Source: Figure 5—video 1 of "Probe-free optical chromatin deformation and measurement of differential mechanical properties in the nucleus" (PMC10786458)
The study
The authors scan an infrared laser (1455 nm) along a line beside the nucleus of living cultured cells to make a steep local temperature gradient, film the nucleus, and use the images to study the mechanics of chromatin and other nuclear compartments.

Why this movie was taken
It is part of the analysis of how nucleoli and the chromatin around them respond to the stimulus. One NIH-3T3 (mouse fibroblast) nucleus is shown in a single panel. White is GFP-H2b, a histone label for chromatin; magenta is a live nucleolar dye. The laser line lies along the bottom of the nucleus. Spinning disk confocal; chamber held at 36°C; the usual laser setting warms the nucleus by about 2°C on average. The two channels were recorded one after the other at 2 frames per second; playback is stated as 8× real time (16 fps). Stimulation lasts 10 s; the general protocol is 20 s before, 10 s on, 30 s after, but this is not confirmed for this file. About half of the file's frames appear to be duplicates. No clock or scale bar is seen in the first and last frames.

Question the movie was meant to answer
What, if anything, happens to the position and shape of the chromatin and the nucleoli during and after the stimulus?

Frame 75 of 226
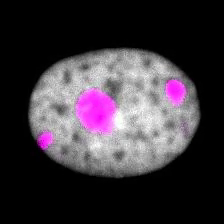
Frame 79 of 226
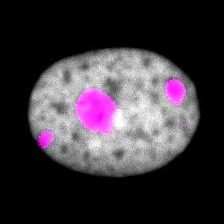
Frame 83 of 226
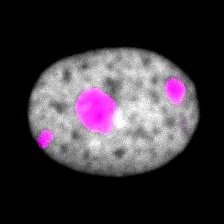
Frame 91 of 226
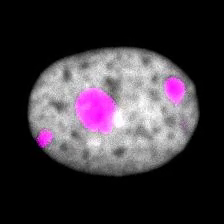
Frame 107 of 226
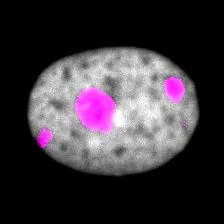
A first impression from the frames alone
Chromatin shears past a nearly stationary nucleolus on both sides. Seen: the large nucleolus moves about as much as the outline, while gaps on both sides move several times further. The gap on the side away from the chromocenter slants during heating, its end nearest the nucleolus trailing, and the elongated gap on the other side also trails at its nucleolar end. The H2b cluster on the heated face moves less than flanking chromatin. Inference: the nucleolus probably acts as an obstacle that drags nearby chromatin, so chromatin is compressed ahead of it and sheared around it. The nucleolus either feels less thermal force or is anchored above or below the plane. Known from other work: nucleoli are liquid-like, so lack of stretching despite this shear would bound the ratio of nucleolar to chromatin stiffness or interfacial tension.

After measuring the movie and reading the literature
Chromatin streams around a nearly still nucleolus
When one side of this nucleus is heated, chromatin on both sides slides two to four times further than the large nucleolus, and chromatin near the nucleolus is held back; the source paper already reports and plots this from the same movie.

Two tests that the cause needs cannot be run here: imaging in depth for attachments, and reversing the laser. One test went against the reader: the left gap's slant is not resolved. So did one against my first report: shortening of chromatin ahead of the nucleolus is not distinguishable from zero.

What is seen, in one nucleus of one, is chromatin streaming past an almost static nucleolus. Heating from below shifts the large nucleolus about 1.2 pixels, as much as the far nuclear outline, while flanking chromatin moves about 4 to 7. In rows level with the nucleolus, movement climbs from 1.7 pixels inside it to 2.5 at its edge and 5.7 at 22-35 pixels, then falls toward the envelope. That fall makes the pooled correlation with distance nil, so the proposed refuting test must be read in matched rows. Masking the nucleolus kept the gradient, and a synthetic image with freely slipping chromatin gave a sharper step. The elongated gap trails at its nucleolar end in the displacement field, though its blob shape tilted the other way. The bright H2b cluster lags at about 2.5 pixels.

The interpretation is partly supported. Chromatin acts as a connected gel held back at the envelope and at this nucleolus. Anchoring outside the plane is the likeliest reason for the nucleolus's stillness but is untested, and a weaker thermal force remains possible. Chromatin on the heated face spreads sideways by about 5% (range 2.7-6.7), and this recovers. Compression is not shown: shortening and area change both include zero, and H2b brightness there fell slightly, which heat alone could cause. Nor is absence of stretching firm: the nucleolus's aspect ratio rose about 3% over the frames just before heating and did not return at once. No stiffness bound follows.

The behaviour is not general. In two other heated nuclei, 0 of 2 had a static nucleolus: five of six dark pockets moved and one could not be tracked. The unheated control was still.

The source paper already reports this. Figure 5 shows this nucleus, calls the nucleolus an obstacle, and plots rising displacement with distance in nine nuclei; its supplement shows nine with moving nucleoli and no gradient. The text proposes anchoring and network effects. Its 32-pixel windows exceed its half-micron shells, so the match between nucleolus and nearest shell is partly a resolution effect, though blur alone does not make my gradient. Only the sideways spreading, in one nucleus, was not found in print.

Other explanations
1. Nucleolus feels less thermal force, no anchor. For: cannot be excluded in one plane. Against: an unanchored inclusion should be carried by the gel; 5 of 6 dark pockets in two other nuclei moved, as do nucleoli in Fig 5 supplement 1. About 20% as a main cause of the static nucleolus; may contribute.

2. Image-matching blur. For: windows on the nucleolar edge copy its motion; with 33-px windows even a free-slip step is smeared out to about 12 px. Against: masked and 9-px windows keep the gradient. About 3% as the whole explanation; the first 4 px remain partly unresolved.

3. Envelope drag and heat geometry alone, without the nucleolus. For: displacement does fall toward the envelope, pooled correlation is nil, and the sign of shear in the lower left fits envelope drag. Against: displacement is lowest at the nucleolus in mid-nucleus, with 2-3 fold difference in the same rows. About 5%.

4. Drift or refocus. For: the outline shifts 1-2 px and does not fully return (-0.6 top, -1.3 bottom). Against: cannot make relative motion. Below 2% for the shear; it may explain most of the nucleolus's own movement.

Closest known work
PMC10786458 (opened; source and nearest): same movie, same obstacle reading, distance gradient over nine nuclei, anchoring proposal, low nucleolar strain. What is left over is only the sideways spreading ahead of one nucleolus and the lag of its H2b cluster.
PMC6879204 (opened, passages): motion and interface of human nucleoli in viscous nucleoplasm; no imposed chromatin displacement.
PMC8613291 (opened, passages): simulated chromatin network and tethering slow nucleoli; same coupling idea, no flow around a static nucleolus.
PMC13144362 (not opened, abstract opening only): Ki-67 anchors chromatin at the nucleolar surface; a possible molecular link.

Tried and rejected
- My own first claim of equal shortening (6.5%) and widening (5.8%) ahead of the nucleolus: withdrawn after the bootstrap; only widening holds.
- Left gap slant: not resolved.
- Elongated gap by blob tilt: contradicts the displacement field; unstable outline.
- Pooled distance correlation: nil before binning (-0.04). A weak value was also present between two unheated periods (-0.17), so this statistic is unreliable.
- "No stretching": aspect ratio per frame was 1.183 and 1.166 (SD 0.012, 0.009) in two unheated periods, 1.202 in heat, 1.208 just after and 1.192 at the end. A rise of about 3% over the frames just before heating is present but does not reverse when heat stops, so it is not clearly heat-linked and slight stretching is not excluded.
- Compaction from H2b brightness: undecided.
- Dense optical flow: unstable patches. Vectors near the hot edge of other movies were unreliable.
- Right-flank strain ahead was too noisy to compare (0.072, -0.015 to 0.231).

